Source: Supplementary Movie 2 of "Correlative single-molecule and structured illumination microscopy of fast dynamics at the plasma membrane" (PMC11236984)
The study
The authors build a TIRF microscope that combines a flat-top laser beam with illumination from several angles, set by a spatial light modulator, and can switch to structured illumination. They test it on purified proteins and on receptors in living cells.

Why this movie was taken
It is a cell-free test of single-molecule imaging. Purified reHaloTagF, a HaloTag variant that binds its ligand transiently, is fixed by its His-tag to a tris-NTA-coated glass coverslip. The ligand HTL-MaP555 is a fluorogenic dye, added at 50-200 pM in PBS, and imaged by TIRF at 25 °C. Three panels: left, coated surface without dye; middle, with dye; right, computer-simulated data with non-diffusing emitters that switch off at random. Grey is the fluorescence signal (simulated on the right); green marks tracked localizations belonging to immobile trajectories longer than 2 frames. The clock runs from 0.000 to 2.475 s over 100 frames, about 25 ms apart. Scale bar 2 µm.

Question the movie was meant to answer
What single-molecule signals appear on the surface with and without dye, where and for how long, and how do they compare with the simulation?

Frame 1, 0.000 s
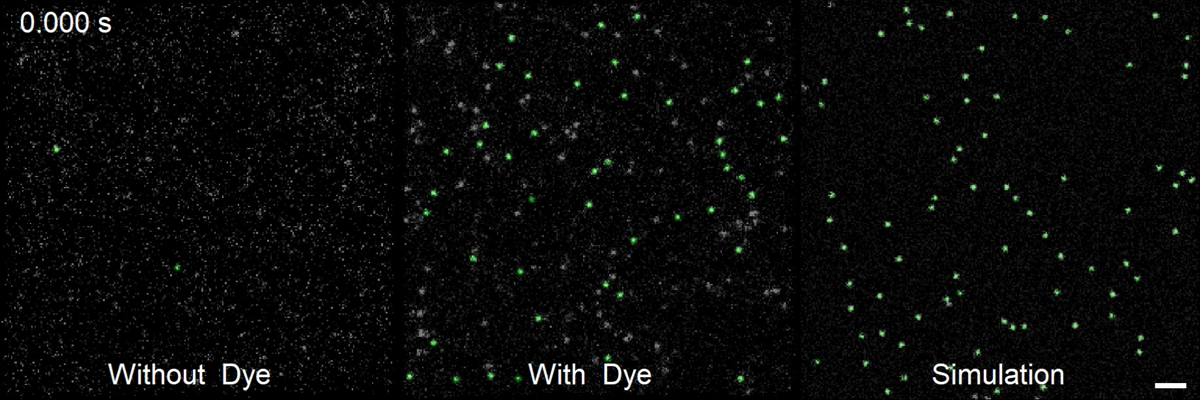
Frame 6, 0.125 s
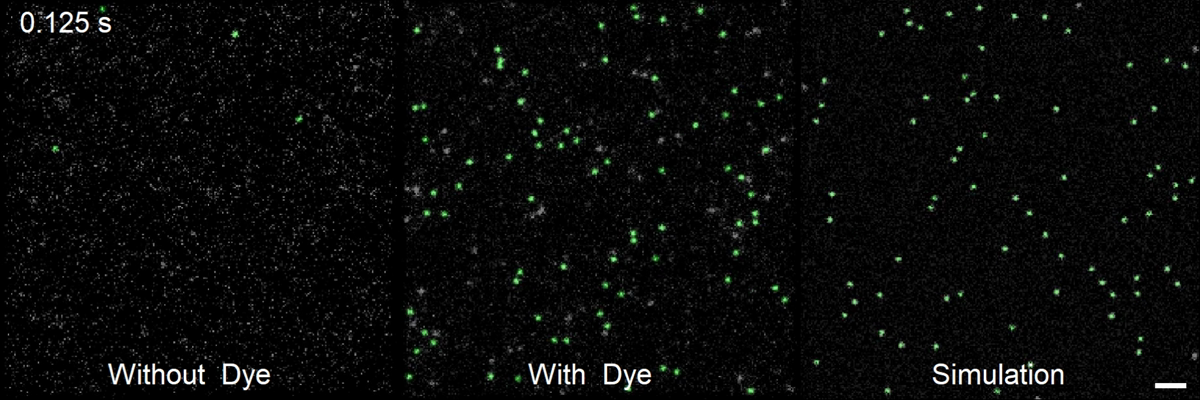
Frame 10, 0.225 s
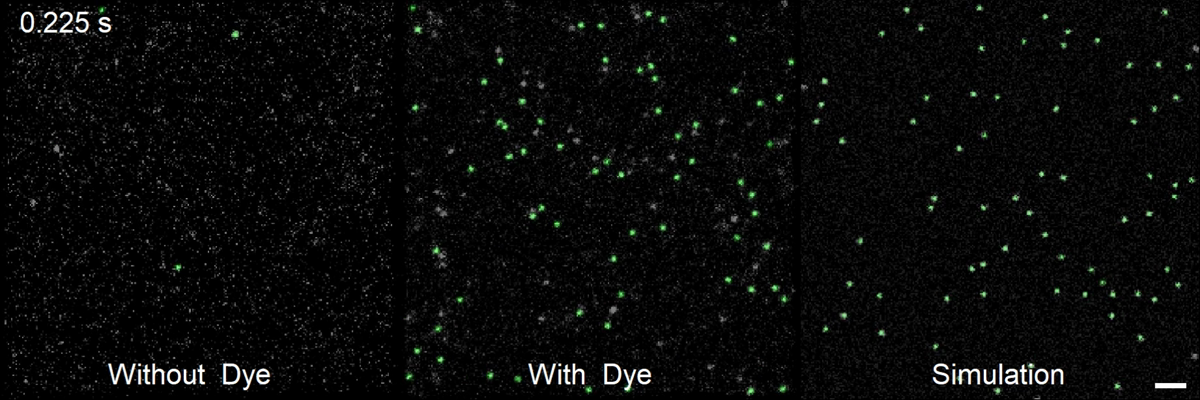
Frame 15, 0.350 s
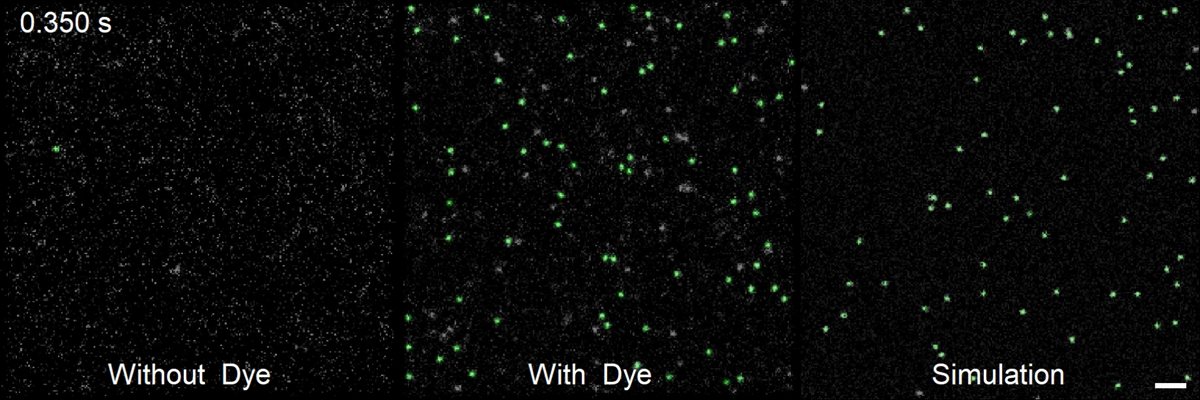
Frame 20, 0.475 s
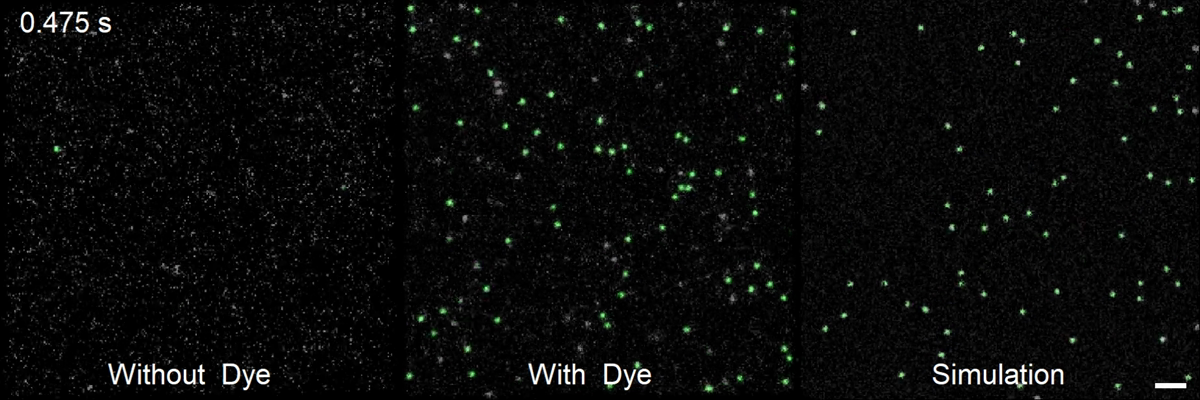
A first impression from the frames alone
Dye-free signal comes mostly from a few recurrent addresses that flicker on and off for the whole recording. Seen: the dye-free tracks are not scattered at random. One site in the lower middle is tracked near 0.00-0.22 s, 1.05 s, 1.55-1.58 s and again about 2.15-2.40 s, with faint light at about the same place in between (for example 0.475, 0.825 and 0.90 s). A second site near the top is tracked at 0.05-0.28, 0.55 and 1.83-2.25 s. At least two others appear to repeat, near 0.55-0.63 and 1.40-1.45 s, and near 0.975 and 1.70 s. Inference: a few long-lived dim sources crossing the detection threshold explain this better than fresh contaminants landing. They could be blinking impurities, weakly emitting protein or coating, or camera pixels with random telegraph noise. The dye recording may hide the same class, which would corrupt any dwell or rebinding analysis.

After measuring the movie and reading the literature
Dim fixed specks mimic molecules without dye
On the protein-coated glass with no dye added, most of the marked "molecules" (15 of 22 strict tracks) come from five faint, stationary light sources that are only now and then bright enough to be counted, and steady spots of a similar kind are also present in the recording with dye.

The dye-free panel is the control for an experiment in which fluorogenic dye binds transiently to reHaloTag fixed on glass. The first reader saw that its few green tracks return to the same places. The pixels confirm this: 15 of 22 strict tracks lie at five sites, and random placement of the joined tracks gives 0.16 close pairs on average where 18 were seen. The pattern does not depend on the authors' marks: mean images of the two halves correlate at 0.89 without dye and 0.17 in the simulation, with no drift.

"Flicker on and off" is only partly right. At three of seven repeated sites the light is there in nearly every untracked frame (56/56, 71/72, 81/81); the other four have dark spells of three to eight frames. Yet all seven traces vary more slowly than shuffled copies of themselves, so their brightness really changes and noise alone does not make the tracks. With gap closing forbidden, such sources are cut into short tracks. Seven further addresses were visited once, and brief arrivals cannot be excluded there.

The spots are about as wide as dye spots and wider than noise grains, which speaks against single camera pixels.

The reader also suspected that the dye recording hides the same class. It holds steady spots: 26 of 166 mean-image peaks are lit at least 95% of the time, against 36 of 105 without dye, 0 of 125 in the simulation and none after scrambling. They carry 436 of 5643 dye detections. Some are as bright as dye and may be stuck dye, so they are not shown to be identical to the dye-free sources. Of 12 sites with repeated dye tracks, six stay lit and six go mostly dark and return. Hence a repeated track is not by itself rebinding. The reader's worry about dwell times is a caution; no corrupted result was shown.

What the sources are is untested: no bare, protein-free or dark recording exists, and the two other movies opened have no dye-free surface. Glass carries long-lived emitters and coating steps add impurities, at similar densities; protein or coating emission stays possible.

The paper does not analyse this panel. Its dye histograms have a low-intensity peak I found no explanation for. Steady background could feed it, but the share looks too small and display scaling defeated a photon comparison.

Verdict: real, well supported from one recording, ordinary in kind.

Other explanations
1. Fresh contaminants landing for most tracks: about 4%. Against: 18 close repeats with about 0 expected, light between tracks. Possible for the single-visit addresses.
2. Camera pixels or telegraph noise: about 3%. Against: PSF-wide, not single-pixel. For, weakly: single-frame dye-free fits are slightly narrower than dye spots. Dye-free peaks do not reappear in the dye panel within +/-14 px, but crop registration is unknown and the same camera region is assumed.
3. Noise or codec persistence: <1%. Simulation in the same file shows no steady spots (0 of 125) and scrambling removes them.
4. Carry-over MaP555 dye: about 3%. Dye tracks are short (mean 6.5 frames) and the dye-free sources last 100 frames; some steady bright spots in the dye panel show that long-lasting dye is not impossible.
Within the fixed-source explanation: complete dark-state blinking as the main process, about 15%; it fits (235,34) and partly (56,149), not the 3 always-lit sites.

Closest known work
Nearest: PMC6210800 (opened): dye-free glass gives false localizations, 0.2 per um2 before cleaning, and functionalization raises the number again after cleaning (259-313 per 1.7e-5 cm2, about 0.15-0.18 per um2). Same: false localizations on dye-free functionalized glass. Differs: much higher power, other coatings, separated by spectrum.
PMC4759603 (opened): bare coverslips hold fixed single emitters near 600 nm, 0.01-0.1 per um2, non-blinking, lasting seconds to minutes, unaffected by cleaning. Same: fixed, dim, long-lived. Differs: non-blinking there, whereas all 7 sites here vary.
Left as new: only the counted case, i.e. how threshold crossing splits such sources into repeated short tracks on a tris-NTA/reHaloTag surface, and the share of steady spots in the dye panel.
Seen as abstracts only: PMC9912333, PMC11701368, PMC7820506, PMC12982735.

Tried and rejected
Photon calibration from adjacent-frame variance: 0.11-0.28 of a simulated emitter but 0.05-0.13 of a dye emitter; inconsistent, discarded (display clipped and compressed).
Noise crossing a fixed level as the whole story: rejected by shuffle test at 7 of 7 sites, although longest-run length alone was not unusual at (178,266) (p=0.20) or (164,265) (p=0.14).
Cross-panel pixel match: nothing found, weak test.
Recurrence at 3-5 px in the dye panel: crowding only (38 v 48.5); excess only below 1.5 px (36 v 6.8 expected; simulation also 8 v 3.5), and the 36 pairs come from 12 sites, two supplying many.
Detection-pair ratio: inflated by long tracks, not used.
First script failed on a missing module.

